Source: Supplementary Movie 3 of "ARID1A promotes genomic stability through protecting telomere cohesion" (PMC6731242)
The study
The authors ask what loss of ARID1A, a subunit of the BAF (SWI/SNF) chromatin remodelling complex that is often mutated in ovarian clear cell carcinoma, does to chromosomes and to cells going through mitosis. They compare ARID1A wild-type, knockout and naturally mutated human cancer cells.

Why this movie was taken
It is one of three live-cell movies, of RMG1 parental cells, ARID1A knockout RMG1 cells and ARID1A-mutated TOV21G cells. By number and file order this one is TOV21G; no label in the frames confirms it. DNA is stained with SiR-DNA (apparently the red channel) and microtubules are marked with Tubulin-GFP delivered by BacMam virus (apparently green; brightness differs between cells and many show little or none). Single panel, inverted wide-field fluorescence microscope, 20x objective, 37 °C, 5% CO2. Cells were filmed for 24 h; whether these 43 frames cover all of it, and the frame interval, are not stated. No clock or scale bar is visible.

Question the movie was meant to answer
How do the chromosomes of these ARID1A-mutated cells behave when a cell divides?

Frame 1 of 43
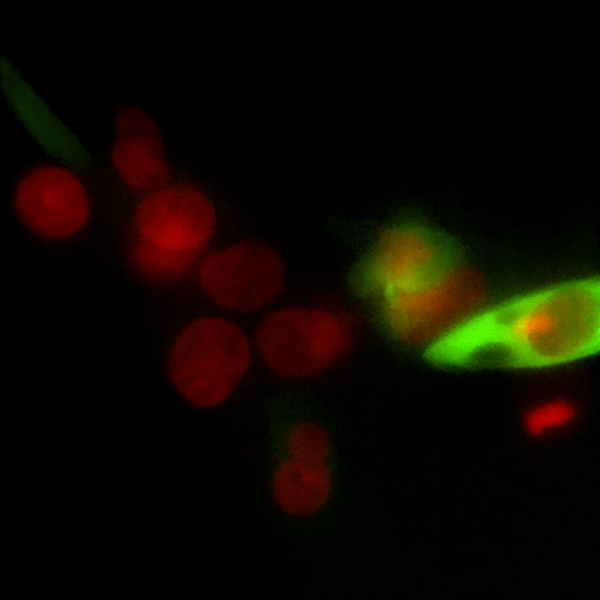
These are human ovarian clear cell carcinoma cells, probably ARID1A-mutated TOV21G, and the movie tests whether they can hand their chromosomes cleanly to two daughters. Normally, replicated sister chromatids stay joined by cohesin and condense, and spindle microtubules attach to their kinetochores and align them on a metaphase plate. Once every kinetochore is attached, the checkpoint releases separase, cohesin is cut and the sisters part. ARID1A belongs to the BAF complex, which opens chromatin and controls transcription; other work also ties it to topoisomerase II-dependent untangling of sister DNA [PMC10815128]. Its loss could therefore produce misaligned, lagging or bridged chromosomes.

Most cells are in interphase, their SiR-DNA spread through smooth, round or oval nuclei. Some nuclei overlap, and one looks two-lobed, which could be a misshapen nucleus or two stacked cells. One division is probably already ending: two short, bright SiR-DNA bars lie parallel and face each other about one nuclear diameter apart, one in the open and one overlapping the elongated tubulin-rich cell. The open bar holds roughly half the SiR-DNA signal of a large nucleus in the central cluster, as expected of one separated chromatid set rather than a full metaphase plate. Late anaphase or telophase is therefore the best reading, although the split itself is not seen and a metaphase plate or shrunken dying nucleus is not excluded. The tubulin-rich cell is in interphase, with Tubulin-GFP filling its cytoplasm around an intact nucleus; it hides much of the gap, so a DNA bridge cannot be judged.

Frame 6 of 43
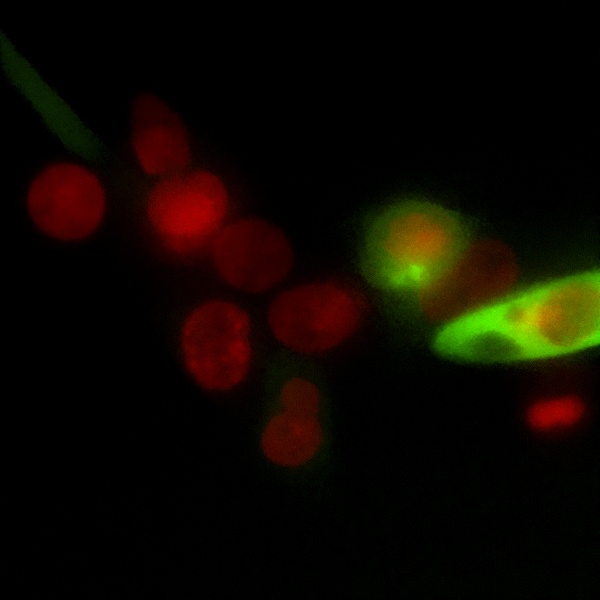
One cell is now entering mitosis. In the lowest-left nucleus of the central cluster, SiR-DNA goes from smooth to a few bright grains at one edge by frame 5, then to coarse clumps throughout a narrower nucleus by frame 6. This looks like prophase, in which condensin compacts the replicated chromosomes before the nuclear envelope breaks down. The outline is still nuclear, so breakdown has probably not happened yet.

The two parallel DNA bars stay apart and face each other while both broaden and lose roughly a sixth to a fifth of their peak SiR-DNA brightness. The open bar keeps the same total signal, so its DNA is spreading out rather than being lost. That fits telophase sets starting to decondense as Cdk1 activity falls, and argues against a single metaphase plate waiting on its checkpoint. Bleaching or a turning disc could add to the dimming.

The moderately Tubulin-GFP-positive cell rounds up, and its tubulin gathers into a bright focus beside the nucleus, probably at the centrosome. Rounding suggests approaching mitosis, yet its DNA shows no clear condensation, so simple loss of adhesion is possible. The two-lobed nucleus moves as a unit, favouring one misshapen nucleus or one binucleate cell.

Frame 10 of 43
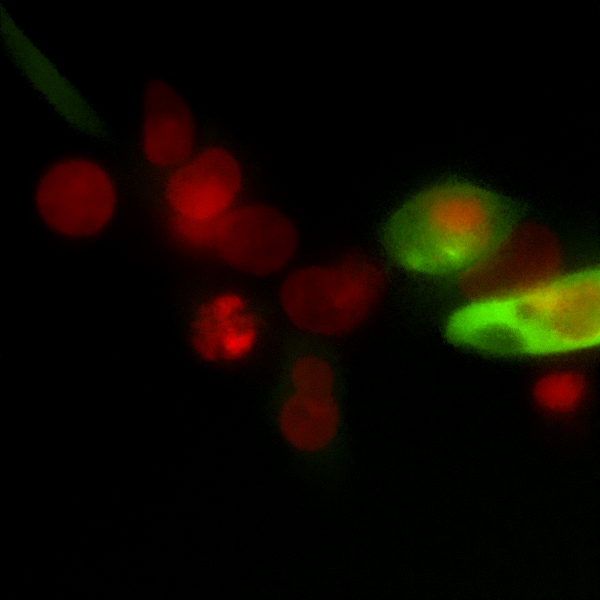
The newly mitotic cell has moved from prophase into what is probably prometaphase. Its SiR-DNA coarsens into thread-like clumps by frame 8. The smooth nuclear outline is then lost, and by frames 9 and 10 the DNA is a smaller, ragged cluster with dark gaps. Condensin has probably compacted the chromosomes while Cdk1 activity dismantled the envelope, which would let microtubules reach the kinetochores. Tubulin-GFP is very faint in this cell, but by frames 9 and 10 two weak patches lie on opposite sides of the DNA, probably the poles of a forming bipolar spindle. No plate has formed. Scattered chromosomes are normal at this stage, so this is not yet an alignment defect.

The open set of the finishing division goes from a bar to a shorter, thicker, rounder body, and its partner over the tubulin-rich cell also broadens and dims. Both are probably decondensing toward daughter nuclei, with some of the shape change coming from a disc-shaped set turning its face upward.

The moderately Tubulin-GFP-positive cell spreads again and grows a pointed edge, its DNA still not condensed into chromosomes. Its earlier rounding was therefore probably a temporary shape change, and its persistent tubulin focus fits an interphase centrosome.

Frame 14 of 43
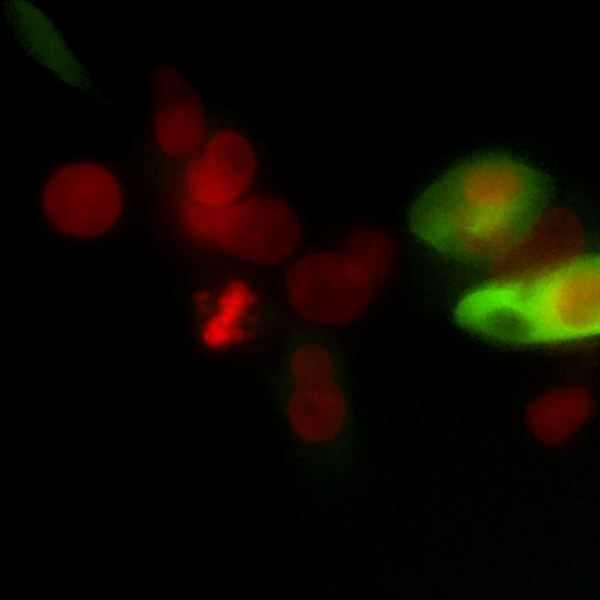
The mitotic cell is gathering its chromosomes toward a spindle equator, moving from early to late prometaphase. The ragged SiR-DNA cluster pulls inward through frames 11 and 12, then becomes a slanted, uneven bar by frame 14, with weak Tubulin-GFP on both sides of it. This fits a bipolar spindle with chromosomes collecting between its poles; microtubule attachment and kinetochore motors such as CENP-E probably drive the congression. Some DNA still lies off the bar, including small clumps to its sides. Such stragglers can keep the spindle checkpoint active, but they are common at this stage, so they are not yet a lasting alignment defect.

The open daughter of the other division expands into a larger, smoother nucleus, its peak SiR-DNA falling by about 40% since frame 10. It is probably decondensing inside a re-formed envelope and returning to interphase. Its partner remains a soft bright patch overlapping the tubulin-rich cell, so the pair reads as two products of one completed segregation.

The moderately Tubulin-GFP-positive cell stays in interphase, its tubulin focus weaker. A second nuclear outline begins to slide out from under its first nucleus at frames 12 to 14.

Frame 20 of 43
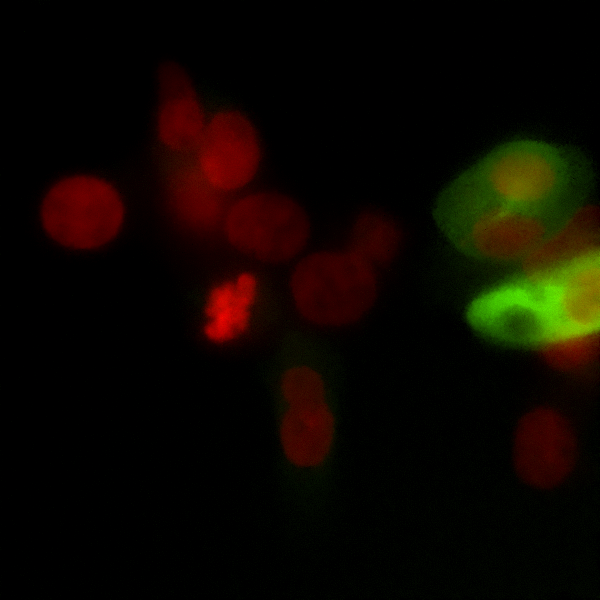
The mitotic cell is still holding its sister chromatids together while it tightens its chromosomes toward a metaphase plate. The side clumps and loose DNA seen at frame 14 are drawn in, leaving one small isolated DNA fleck at frame 16 that is gone by frame 17. The main mass is broad and lumpy through frames 17 and 18, then somewhat narrower by frame 20. The earlier stragglers were therefore mostly late-congressing chromosomes, but the plate remains knobbly, with a lobe protruding at one end, so alignment may be incomplete. No split is visible. A few unattached kinetochores could be keeping the checkpoint on and cohesin intact, although a tilted plate would also look uneven. Without the frame interval or a control cell, I cannot call this a delay or attribute it to ARID1A loss.

The hidden daughter of the other division probably comes into view now, bulging from frame 16 past the edge of the tubulin-rich cell that faces its sister.

In the moderately Tubulin-GFP-positive cell, the second nucleus separates clearly, with the tubulin focus between the two. It darkens the Tubulin-GFP around it, as a nucleus inside that cytoplasm would. This cell may be binucleate, perhaps from an earlier failed cytokinesis, but a closely overlapping neighbour could look similar. The other visible nuclei stay smooth and in interphase.

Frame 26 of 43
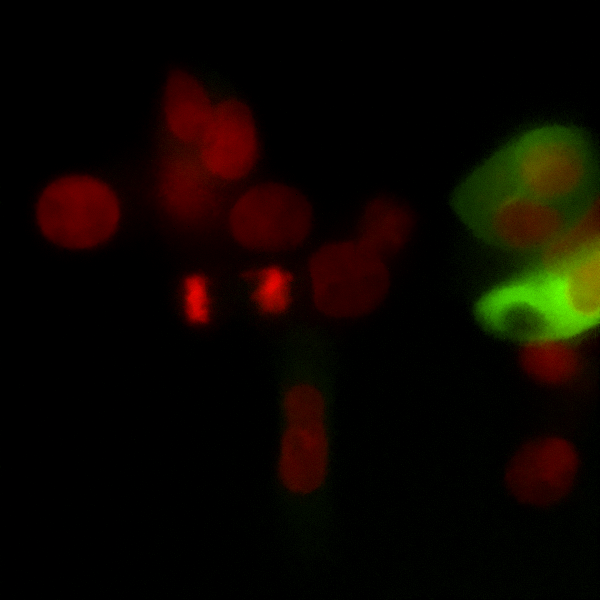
The mitotic cell has satisfied or overridden its spindle checkpoint and entered anaphase. Its chromosomes stay in one lumpy plate through frame 22, widen at frame 23, and are parting into two masses by frame 24. Separase has probably cut cohesin, letting kinetochore microtubules shorten and the spindle elongate. Separation takes only a few frames, against many spent in alignment.

Parting is not clean. The masses stay joined along both edges at frame 24, and thin SiR-DNA strands span the gap at frame 25. By frame 26 no continuous strand is visible, but one set is ragged and trails an arm toward its compact sister. The strands could be sister DNA still tangled because topoisomerase II has not finished, fitting the proposed BAF link, or lagging chromosomes from faulty attachments. Long arms also trail in normal early anaphase, and a fine bridge could persist undetected.

In the moderately Tubulin-GFP-positive cell, both nuclei shift together with the cytoplasm, favouring a binucleate cell.

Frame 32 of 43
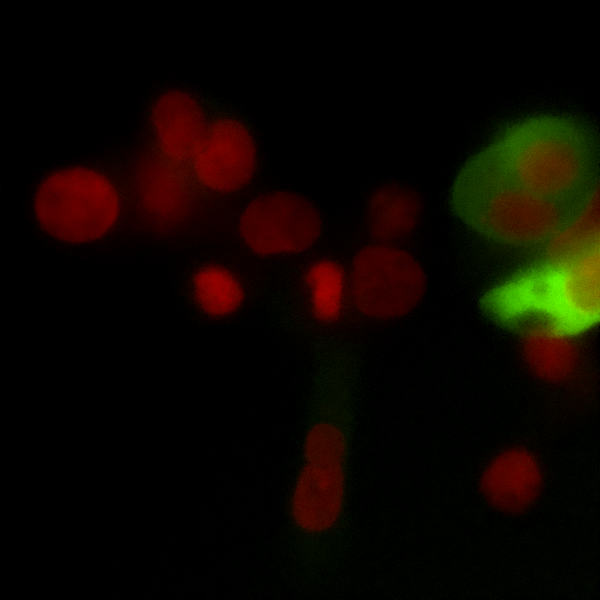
The dividing cell is moving from anaphase into telophase, and its two chromosome sets are becoming daughter nuclei. They move further apart, by roughly 40% since frame 26, probably as the spindle elongates and then the daughter cells spread away from each other. From about frame 29 one set opens from a narrow bar into an oval of nearly twice the projected area. Both sets lose about a third of their peak SiR-DNA brightness, although the sister stays bar-like. Some loosening is therefore likely in both, as expected when Cdk1 activity falls and condensin's compaction is undone, but the oval may largely be a compact disc turning its face toward view.

The arm that the sister trailed at frame 26 shortens and folds into a hook on the inward side, reduced to a small bump by frame 32. The lagging DNA stays attached to this set rather than forming a separate micronucleus. The two sets carry similar total SiR-DNA, within about 10%, so no gross imbalance is seen, although a few chromosomes would be missed. No bridge is visible between them, though SiR-DNA could miss an ultrafine one. Weak Tubulin-GFP remains on the sister's inward side, perhaps central-spindle remnant, but the faint long cell's tip reaches the same place. The midbody and cytokinesis therefore cannot be confirmed.

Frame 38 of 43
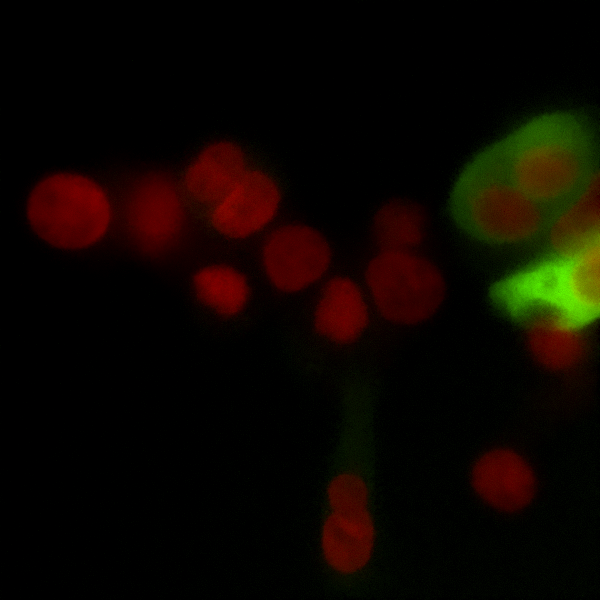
The two daughter nuclei are returning to interphase at different visible rates. The one with the trailing arm still shows its hook through frame 35, then loses both hook and bar shape by about frame 36. By frame 38 it is a broader, dimmer oval, about 1.7 times its frame 32 area. Its chromatin is probably decondensing as nuclear import through a re-formed envelope swells the nucleus. Its lagging DNA has therefore not visibly blocked nuclear re-formation, and no micronucleus is seen.

Its sister stays smaller and brighter. It narrows from an oval to a bar around frames 34 to 36, then turns angular by frame 38, so its earlier oval was probably mostly a compact disc seen more face-on. Slower import or poorer spreading could explain the lag. The two nuclei hold nearly equal total SiR-DNA, which makes a large DNA imbalance unlikely but cannot count single chromosomes. The daughters draw only slightly further apart, with no visible bridge.

In the long, faintly Tubulin-GFP-positive cell, the bright patch present since the start near the meeting of the two nuclear lobes sharpens into a line. This suggests a deep fold or two overlapping nuclei.

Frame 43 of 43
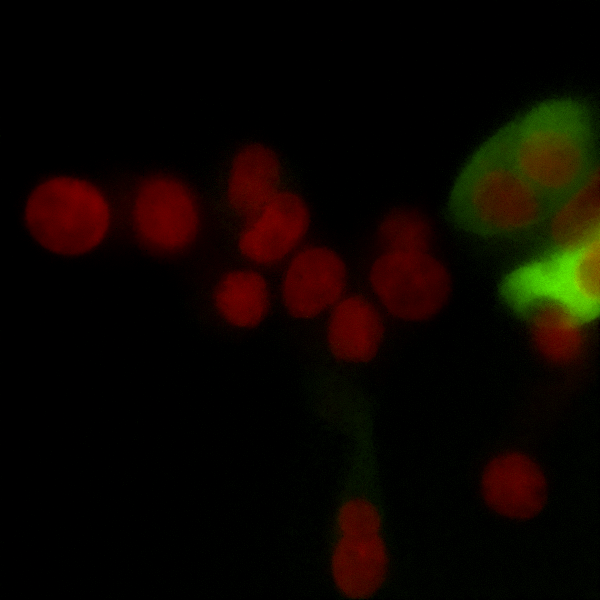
The slower daughter nucleus is now catching up, so both products of the division are settling into interphase-like form. At frame 38 it was small, bright and angular. By about frames 39 to 41 it is a larger, rounder nucleus with more even SiR-DNA, then changes little, as expected if chromatin decondenses and nuclear import expands the new envelope. Its sister, which absorbed the trailing arm, becomes a smoother oval. Their areas are now close, so the earlier mismatch was probably mostly timing or flattening, although losing or gaining a few chromosomes would not show. The daughters stay about equally far apart, with no visible bridge or micronucleus.

This cell therefore aligned its chromosomes gradually, separated them with trailing DNA strands, and still formed two single nuclei. One division without a wild-type control cannot tie those strands to ARID1A loss.

In the long cell, the line between the lobes fades to a small spot while both lobes remain, so fold or overlap stays unresolved.

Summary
The movie follows one human ovarian carcinoma cell, probably ARID1A-mutated TOV21G, through mitosis, while a second division is probably just ending nearby. The followed cell's SiR-DNA clumps at frames 5–6 as chromosomes condense, and the nuclear outline is lost by about frames 8–9. Very faint Tubulin-GFP then flanks the DNA, probably as a bipolar spindle. The chromosomes gather into a slanted bar by frame 14. Stragglers join by about frame 17, but the plate stays knobbly through frames 20–22. While any kinetochore is unattached, the spindle checkpoint normally keeps cohesin intact; once it is satisfied, separase lets sisters part. Separation begins at frames 23–24, with thin DNA strands across the gap at frame 25 and no continuous strand by frame 26. One set keeps a trailing arm, which folds into a hook and is absorbed by about frame 36. The daughters decondense unevenly between frames 32 and 41, then form two single nuclei of similar size and similar total SiR-DNA by frame 43. The tubulin signal is too weak to show kinetochore fibres or a midbody, so attachment and cytokinesis are inferred. Most other cells stay in interphase.

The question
The movie answers this partly. The chromosomes condense and congress gradually, with some DNA off the plate at frame 14, one isolated fleck at frame 16 and an uneven plate at frame 20. They then separate untidily, with joined edges at frame 24, strands at frame 25 and a trailing arm at frame 26. The arm joins its nucleus, leaving no visible bridge or micronucleus by frame 43. These strands fit incomplete sister untangling or lagging chromosomes. A review links ARID1A loss both to poor topoisomerase II untangling and to lower STAG1 and weaker telomere cohesion [PMC10815128], but this movie reports neither, and ultrafine bridges or small changes in chromosome number would be missed.

The companion movies give only a rough comparison. In the parental RMG1 movie, one cell parts with a short tail on one set and no strand seen across the gap, while another has DNA between its sets just after separation starts, where that movie ends. In the ARID1A knockout movie, several strong strands span a wide gap before it clears. Brief trailing DNA is therefore not unique to ARID1A-deficient cells, and single divisions cannot show that ARID1A loss causes it.

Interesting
First, two compact parallel DNA bars at frame 1 are probably daughters of an earlier division. The open one holds about half the SiR-DNA of the followed cell before it divides, both broaden and dim together, and two interphase-like nuclei occupy this area later. I am fairly sure; earlier frames showing the split would test it.

Second, the moderately Tubulin-GFP-positive cell holds two nuclei, separating from about frame 12 and distinct from frame 20 to 43, and another cell keeps a two-lobed nucleus throughout. Failed cytokinesis or abnormal nuclear shape could explain them. A step in tubulin brightness between the two nuclei around frames 26–30 could instead mark two closely pressed cells. I am moderately sure of the first and unsure of the second. Membrane and lamin markers, with counts across genotypes, would help.

Third, the daughters re-expand at different rates (frames 32–41), and the slower one is not the one with the trailing arm. Their similar total SiR-DNA makes a large DNA imbalance unlikely, so unequal import or spreading fits better, with low confidence. A nuclear-import reporter and chromosome-specific FISH would separate these.

